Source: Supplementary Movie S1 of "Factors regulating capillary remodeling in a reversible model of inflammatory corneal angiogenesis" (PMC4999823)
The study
The authors place two nylon sutures in the normally avascular cornea of male Wistar rats so that new vessels grow in from the limbus. About four days later (0 h) the sutures are either removed (suture OUT) or left in place (suture IN), and the corneas are followed to 120 h by imaging and gene expression analysis.

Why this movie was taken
It is part of the in vivo confocal microscopy of the living cornea, used to examine inflammatory cells, vessel lumens and sprout tips. The view is a single greyscale panel with no fluorescent marker described; brightness is taken to be light reflected by the tissue and cells. The printed label reads "Cornea Sequence [0], 2014-03-24, OS" (OS normally means left eye, although the methods say the right eye was sutured). The suture arm, time point, frame interval and scale are not given, and the field may shift between frames.

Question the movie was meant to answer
What do the vessels and their lumens look like in the living cornea, and how does blood move through them?

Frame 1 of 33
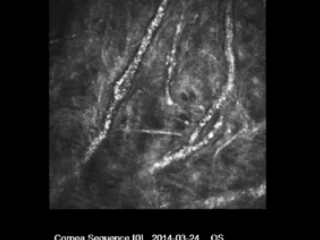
The rat cornea is normally kept avascular and transparent, but the suture's inflammatory signals, with VEGF a main driver in other work, have drawn new vessels in from the limbus. Endothelial cells sprout, open lumens and join into loops, so blood can enter and return; perfusion then helps decide which capillaries persist and which regress. This sequence probes whether these lumens are open and how blood passes through them.

Several vessels have already formed lumens packed with blood cells, whose reflections give the columns their granular texture, while thin dark margins probably mark the vessel wall and its immediate surroundings. One vessel narrows sharply below a bulge with a darker centre, which could be a branch point, a fold or a tissue pillar splitting the lumen. A hazier granular band along the edge of the field, nearly twice as broad as the others, is probably a larger vessel partly out of focus. In the narrower lower-right branches, cells sit as separate clumps, suggesting passage in small groups with plasma gaps between them. The slim central vessel ends in a bright tip, either a blind sprout or a vessel leaving the thin optical section. Smooth, thin lines between the vessels are probably nerves or stromal fibres. The hazy matrix fits inflamed, disturbed stroma. One frame shows filled lumens, but cannot yet tell moving blood from stalled blood.

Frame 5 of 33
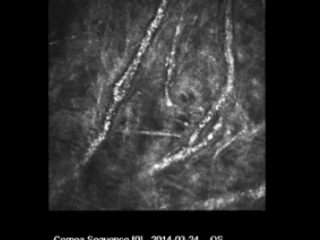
The blood columns hold exactly the arrangement they had at the start. In the lower-right branches, the oval clump near the junction, the paired clumps in the neighbouring branch and the granular column they lead into keep their shapes, order and spacing. The bulge and the bright end of the central vessel are also unchanged.

This is not evidence that blood has stalled. The stroma, down to its fine grain, matches as closely as the vessel contents, and the small drift carries the caption with it, so these frames are almost certainly one scan held on screen. Freely flowing capillary blood would reshuffle such a pattern within a fraction of a second, but so would a living eye's own small movements shift the tissue beneath the caption, and neither is seen. My suggestion that cells pass in small groups is therefore neither supported nor weakened: the clumps are there, but nothing yet shows whether they move. A second, separate scan is needed to tell flow from stasis.

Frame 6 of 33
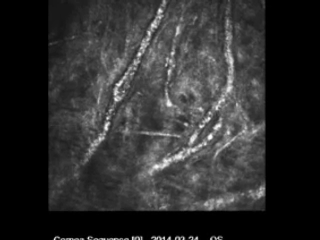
The blood columns show no resolvable advance over this interval. The oval clump by the junction, the paired clumps in the neighbouring branch and the granular column they lead into keep their order and spacing, and even the fine grain in the bulged vessel is unchanged. The central vessel's bright end has not extended either, as expected, since sprouts in other tissues grow over hours.

The stroma again matches just as closely as the vessel contents, so this is probably still the first scan, and it cannot separate stasis from flow. Clumps changing order or moving relative to the stroma would show that a lumen is perfused; persistence across clearly separate scans would favour stasis, or a fixed feature of the vessel.

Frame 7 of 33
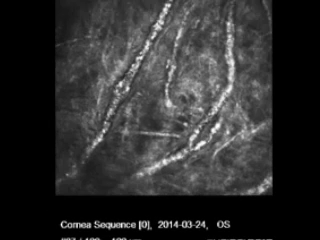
Blood cells are changing position inside these vessels, so the lumens are open and at least partly perfused. The straight fibre and the dark round spaces in the stroma keep their places and sharpness, yet the paired clumps in the outer lower-right branch give way to a different arrangement: two clumps close together, a thin link, then a long clump at the junction. A shift in focal depth would probably have altered the stroma too. This is the first separate scan, and it weighs against general stasis.

Not everything has changed. The inner branch still carries bright cells where the oval clump lay, so that spot may be refilled, hold a stuck cell, or simply be where the lumen comes into focus. Beyond it, the branch now joins the shared column by a thin bright thread, so the two lumens probably connect. In the bulged vessel, the grain is reshuffled and cells fill more of the segment below the bulge, so part of that apparent narrowing was uneven filling. The bulge's dark centre stays at the same site while the cells around it differ, as a pillar or small loop would do.

The central vessel's bright end has stayed put, fitting a blind tip or a turn out of the plane. Because individual cells cannot be matched, flow direction and speed remain unknown.

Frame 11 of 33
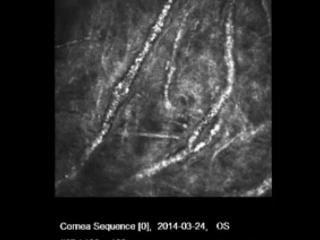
The blood cells show no resolvable advance over this interval. In the lower-right branches, the two close clumps, the thin link and the long clump at the junction keep their order and spacing, and the column they join keeps its beading. The bulge still rings a darker centre, and the central vessel's bright end stays put.

This is no evidence for stalled flow: the surrounding stroma is equally unchanged and the small shift carries the caption with it, so these frames are probably one scan held on screen rather than successive views of the eye. The rearrangement at frame 7 therefore remains the only evidence that these lumens are perfused. Blood may be moving steadily or changing speed between scans, as it does in capillaries of the rat retina (PMC10622421). The thin link between the inner branch and the shared column still suggests that the two connect, but no cell has been seen to cross it.

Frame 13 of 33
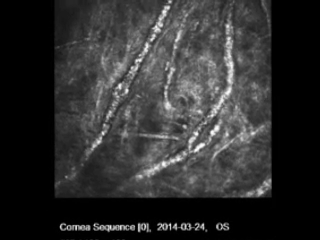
The blood cells show no resolvable advance, and the vessels have neither extended nor changed calibre. In the lower-right branches, the two close clumps, the thin link and the long clump at the junction hold the same order and spacing, as does the beading of the column they join. The stroma matches equally well and the slight displacement again includes the caption, so this is most likely still the scan that appeared at frame 7, and it says nothing new about whether blood is moving or stalled.

What this scan does support is anatomical: both branches contain blood cells right up to where they converge on the shared column, so blood has probably entered each of them, whichever way it runs. Whether cells cross the narrow convergence freely, or queue there, needs another separate scan.

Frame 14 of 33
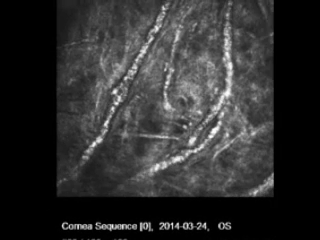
Blood cells have rearranged again inside lumens that otherwise keep their course, so this second separate scan strengthens the case for perfusion. The stromal fibre and dark round spaces remain in place, although slight distortion and fading elsewhere suggest a small shift of the eye. In the outer lower-right branch, the separated clumps have given way to an almost continuous train leading into the shared column. In the inner branch, a bright oval clump now stands behind a dark gap where the thin thread had been.

That thread was therefore probably a transient line of cells, or an edge of the lumen briefly in focus. The clump, however, sits where bright cells also sat at frames 1 and 7, so this spot may hold a stuck cell or be where the lumen turns brightly into focus; it need not be passing blood.

The bulge shows something fixed as well: its dark centre is at the same site as in both earlier scans, while the cells around it have changed. Random plasma gaps would be expected to move, so this favours a tissue pillar or small loop dividing the lumen. The central vessel's bright end stays put, with less obvious exchange, compatible with a poorly perfused blind tip. Direction and speed remain unresolved.

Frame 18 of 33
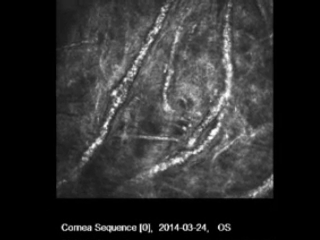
The blood cells show no resolvable advance, and the vessels have neither grown nor changed calibre. The inner lower-right branch still ends in its oval clump behind the dark gap, and the outer branch keeps the same near-continuous train into the shared column. Because the stroma is equally unchanged and the small drift carries the caption with it, this is probably still the scan that appeared at frame 14. The clump's persistence over these frames therefore adds nothing on whether a cell is stuck there; only its recurrence across separate scans bears on that.

The pattern so far, with the cells rearranged at frames 7 and 14 and unchanged in between, probably reflects when new scans were shown rather than blood stopping and starting. Within the bulge, a small dark patch still lies between two rows of cells, at the site where it was seen in the earlier scans. A pillar or a tiny loop fits that recurrence better than plasma gaps, which should shift as cells move.

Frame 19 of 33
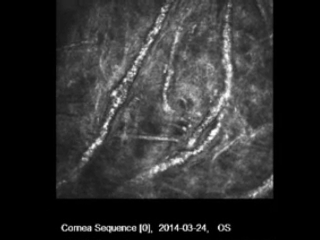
The blood cells show no resolvable advance over this interval, and no vessel has sprouted, widened or regressed. The oval clump at the end of the inner lower-right branch, the long clump in the outer branch and the beading of the shared column keep their order and spacing. The stroma matches too, and the slight drift again includes the caption, so this is probably still the scan from frame 14 and says nothing about flow or stasis.

The held view does qualify my reading of the junction. The dark gap beyond the oval clump seems to run on into the dark margin along the shared column, so it may be vessel wall or surrounding matrix rather than plasma. The inner branch could then end blind or dip out of the plane, making its connection less certain. The clump itself could be packed red cells or a leukocyte; reflectance alone cannot say.

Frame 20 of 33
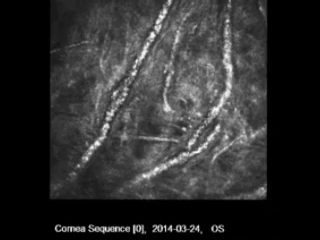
Blood cells have redistributed again while the stromal fibre and dark round spaces keep their places, so this third rearrangement further supports perfusion. In the inner lower-right branch, a looser train now tapers toward the shared column through a faint thread, where the dark gap had been. Because a thread was also there at frame 7, a narrow lumen that cells fill intermittently is now likelier than the blind end I raised at frame 19. The brightest point of that taper still lies where the oval clump lay, so cells may linger there, one may be stuck, or the lumen may simply reflect most at that depth.

The outer branch has lost its long bright clump, and its column now stops short of its previous upper end, probably where plasma has replaced cells or the lumen dips out of focus. In the bulged vessel, cells fill more of the segment below the bulge, again suggesting uneven packing there. Inside the bulge, cells now run mainly along one flank with a smaller group on the other, and the dark centre between them has not moved, which again fits a lumen divided by a pillar or small loop.

The central vessel's end stays put, but its beading has become smoother, so some cell exchange is possible there. Flow direction and speed remain unresolved.

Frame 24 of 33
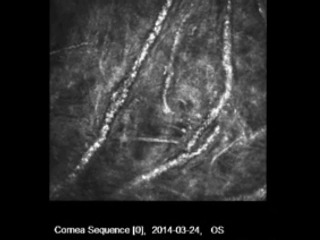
The blood cells show no resolvable advance over this interval, and no vessel has sprouted, widened or regressed. The inner lower-right branch keeps its tapering train and thin thread, and the outer branch its blunt upper end. Because the stroma is equally unchanged and the small drift carries the caption with it, this is probably still the scan that appeared at frame 20, so it cannot show whether cells are moving or stalled.

The held scan does show where cells thin out. The long vessel continuous with the inner branch is densely filled as far as its bend, but nearer the junction its cells lie in a narrower, looser train crossed by slanting dark gaps, then reduce to the thread. This probably marks a narrower or unevenly filled lumen, where resistance would be higher, although a vessel tilting out of the optical plane would look similar. The slanted gaps could be plasma between cells, or moving cells sheared by line-by-line scanning.

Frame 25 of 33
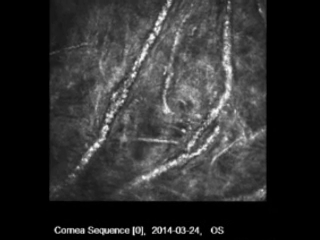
The blood cells show no resolvable advance, and no vessel has sprouted, widened or regressed. The inner lower-right branch keeps its loose train, slanting dark gaps and thread to the shared column, while the outer branch keeps its blunt upper end and its beading. The stroma is equally unchanged and the caption shares the slight drift, so this is probably still the scan from frame 20 and is not evidence of stasis.

The case for perfusion therefore still rests on the three rearrangements at frames 7, 14 and 20. Those show that cells are exchanged within lumens whose courses stay fixed, but too much happens between scans to follow any one cell, so neither the direction of flow nor whether it is steady or intermittent can be read. The slanting gaps, being part of one held image, also cannot yet be assigned to plasma spaces or to cells moving during the scan.

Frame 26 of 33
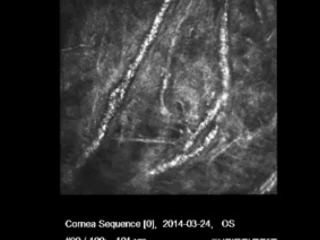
Blood cells have redistributed a fourth time within lumens that keep their courses, further supporting perfusion. In the long vessel continuous with the inner lower-right branch, a denser train has replaced the loose one, so the slanting gaps were a passing arrangement of cells rather than fixed features. Near the junction an oval clump is again bright without a clear thread beyond it. Its site has been bright in every scan so far, while the thread comes and goes, so a fixed feature there, such as a stuck cell or a lumen rising into focus, is as likely as repeated refilling. The outer branch holds a large bright clump, then a dimmer, thinner stretch before the shared column.

The eye has also shifted and probably tilted: the lower ends of the bulged vessel and shared column fade, so focus may explain some of the change. The broad vessel at the edge of the field, granular in earlier scans, now appears as parallel strands, perhaps cells drawn out along its axis by faster flow, or its walls seen at a new depth. The bulge again splits around its dark centre at the same site, strengthening the pillar or small-loop reading. The central vessel's bright end stays put. Flow direction and speed remain unresolved.

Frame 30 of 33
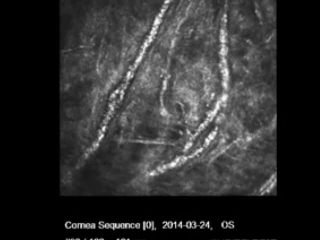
The blood cells show no resolvable advance, and no vessel has sprouted, widened or regressed. The inner lower-right branch keeps its oval clump by the junction, and the outer branch its large clump and thinner stretch. The stroma is equally unchanged and the caption shares the slight drift, so this is probably still the scan from frame 26 and says nothing about flow or stasis.

In the outer branch, the dimmer stretch beyond the large clump still holds cells, so they form a nearly continuous train that narrows before the shared column. Cells may be passing there nearly in single file, or the lumen may be partly out of focus.

A short forked process beside the inner branch, just above the oval clump, could be a side sprout or a dendritic-shaped inflammatory cell against the wall; without a marker or visible movement, the two cannot be separated.

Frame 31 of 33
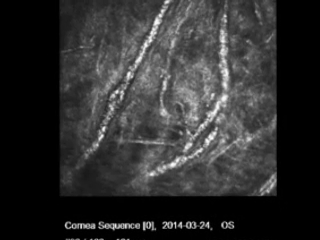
The blood cells show no resolvable advance, and no vessel has sprouted, widened or regressed. The inner lower-right branch keeps its oval clump and the outer branch its train narrowing into the shared column. The stroma is equally unchanged and the caption shares the tiny drift, so this is probably still the scan from frame 26, and it is not evidence of stasis. For the same reason, the unchanged forked process beside the inner branch remains either a side sprout or an inflammatory cell.

The shared column stays packed almost to its far end, then stops at a bright clump against hazy stroma. At frames 7 and 20 cells ran visibly further along the same course, so this is not where the lumen closes. The vessel probably dips out of the optical section here and continues at another depth, or its next stretch holds plasma in this scan.

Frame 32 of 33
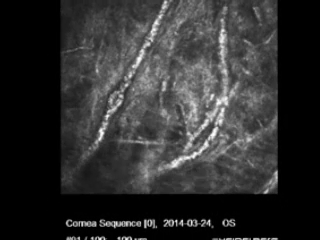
Blood cells have redistributed a fifth time, and the outer lower-right branch now carries a nearly continuous train up to the bend of the long vessel that continues as the inner branch. Its blunt upper end at frame 20 was therefore probably a plasma-filled or out-of-focus stretch. The two branches may form a small parallel loop, which would give blood alternative routes. However, a short segment also leaves the far side of the bend, so two vessels crossing at different depths could look the same.

The inner branch's bright clump, present at the same site in all five earlier scans, has dimmed into a more even train. The nearby stroma also changes more here than between earlier scans, so a focal shift could have hidden a stuck cell as easily as flow could have cleared one. The forked process now lies at the foot of a thin strand, making an isolated dendritic cell less likely than a slender sprout or fibre.

The bulge again rings a darker centre at the same site, now with a clear channel of cells on each side, as expected of a pillar or tiny loop. The central vessel has dimmed, but so has the neighbouring stromal fibre, and the vessel's remaining bright segment keeps its place, so a change in focal depth is the likelier cause and regression is not shown. Flow direction and speed remain unresolved.

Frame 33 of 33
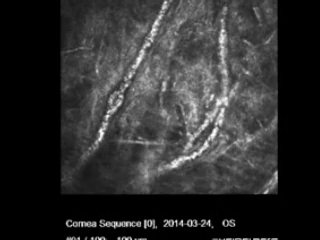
The blood cells show no resolvable advance over this last interval, and no vessel has sprouted, widened or regressed. The outer lower-right branch keeps its nearly continuous train and the inner branch its dimmer one. The stroma and the partly cropped scan counter also match, so this is probably still the scan from frame 32 and is not evidence of stasis.

The held view qualifies the small loop I proposed there: the inner branch's cells fade just short of the shared column, so only the end at the bend looks joined in this scan. The other end may close through a lumen that is plasma-filled or out of focus.

Across the movie, five rearrangements within fixed vessel courses support open, perfused lumens with uneven cell packing. No cell could be followed between scans, so flow direction, speed and steadiness remain unknown. The central vessel's end never visibly extended, but sprouting would probably need longer observation.

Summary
Inflammatory signals from a suture draw limbal endothelial cells into the normally avascular cornea. There they form lumens and loops, and in other systems perfusion helps decide which of these persist. This movie shows that network already carrying blood cells; sprouting itself is not seen. The caption gives no elapsed time, so times here are frame numbers.

The cells hold one arrangement through frames 1–6, then redistribute at frames 7, 14, 20, 26 and 32, while vessel courses and most stromal landmarks persist. The still intervals are six scans each held on screen, since stroma, cells and caption drift together, rather than stalled blood. Trains, clumps and thin links replace one another, most clearly in the bulged vessel and the outer lower-right branch, so cells probably exchange through open lumens and fill them unevenly. Two features stay put while cells change: the dark centre of the bulge in all six scans, and a bright clump near the end of the inner branch in the first five. By frames 32–33 the outer branch carries cells up to the bend, while the central vessel dims as focus shifts. No vessel demonstrably sprouts or regresses.

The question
The movie answers this partly. Lumens appear as columns of reflective blood cells with dark margins, packed in the larger vessels (frames 1 and 11) and thinning to narrow trains in the branches (frames 20–26); a broader vessel runs along the edge of the field. The changes at 7, 14, 20, 26 and 32 support perfusion: in the bulged vessel the cell pattern is largely unrelated from scan to scan, while nearby stroma stays closely matched. Focus changes make 26 and 32 weaker. Perfusion is not shown equally everywhere. The central vessel keeps more of its pattern, and the recurring clump at the inner branch could be a stuck cell or a lumen in sharp focus, so a local plug is not excluded. Direction, speed and steadiness are not answered, since no cell can be matched between scans. That is unsurprising: red cells in rat retinal microvessels move at about 0.2–6.6 mm/s (PMC10622421), so even at the roughly 30 scans per second such instruments allow (PMC13316519) a cell could travel from about 7 to over 200 µm between scans. Walls and vessel ends are not resolved well enough to identify sprout tips.

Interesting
Cells in the bulge pass around a dark centre that stays at the same site in all six scans and is never filled, while the cells beside it change (clearest at frames 7, 26 and 33). A fixed tissue partition, meaning a pillar or small loop as in vessel splitting (intussusception), is now likelier than chance gaps between cells; my confidence is moderate to high for a fixed partition, lower for which kind. In zebrafish, such structures are called pillars up to 4 µm across and meshes above that (PMC10706262); without a scale bar this one cannot be assigned, and its formation was not seen. Fine depth stacks, then endothelial and basement-membrane staining of the same site, would decide.

The two lower-right branches may form a small parallel loop, with filling toward the bend at frame 32 and a thin link at the other end at frames 7 and 20. I am moderately confident they connect somewhere, but less sure of a complete loop, since crossing vessels could look similar. A fluorescent plasma tracer imaged quickly in depth would test this.

A bright clump recurs at one spot near the end of the inner branch through frames 1–31, while cells in the neighbouring branch turn over. An adherent leukocyte or a lodged red cell would do this, but so would a lumen rising into focus; confidence in a stuck cell is low. Labelled leukocytes and red cells, followed at the same depth, would separate these.

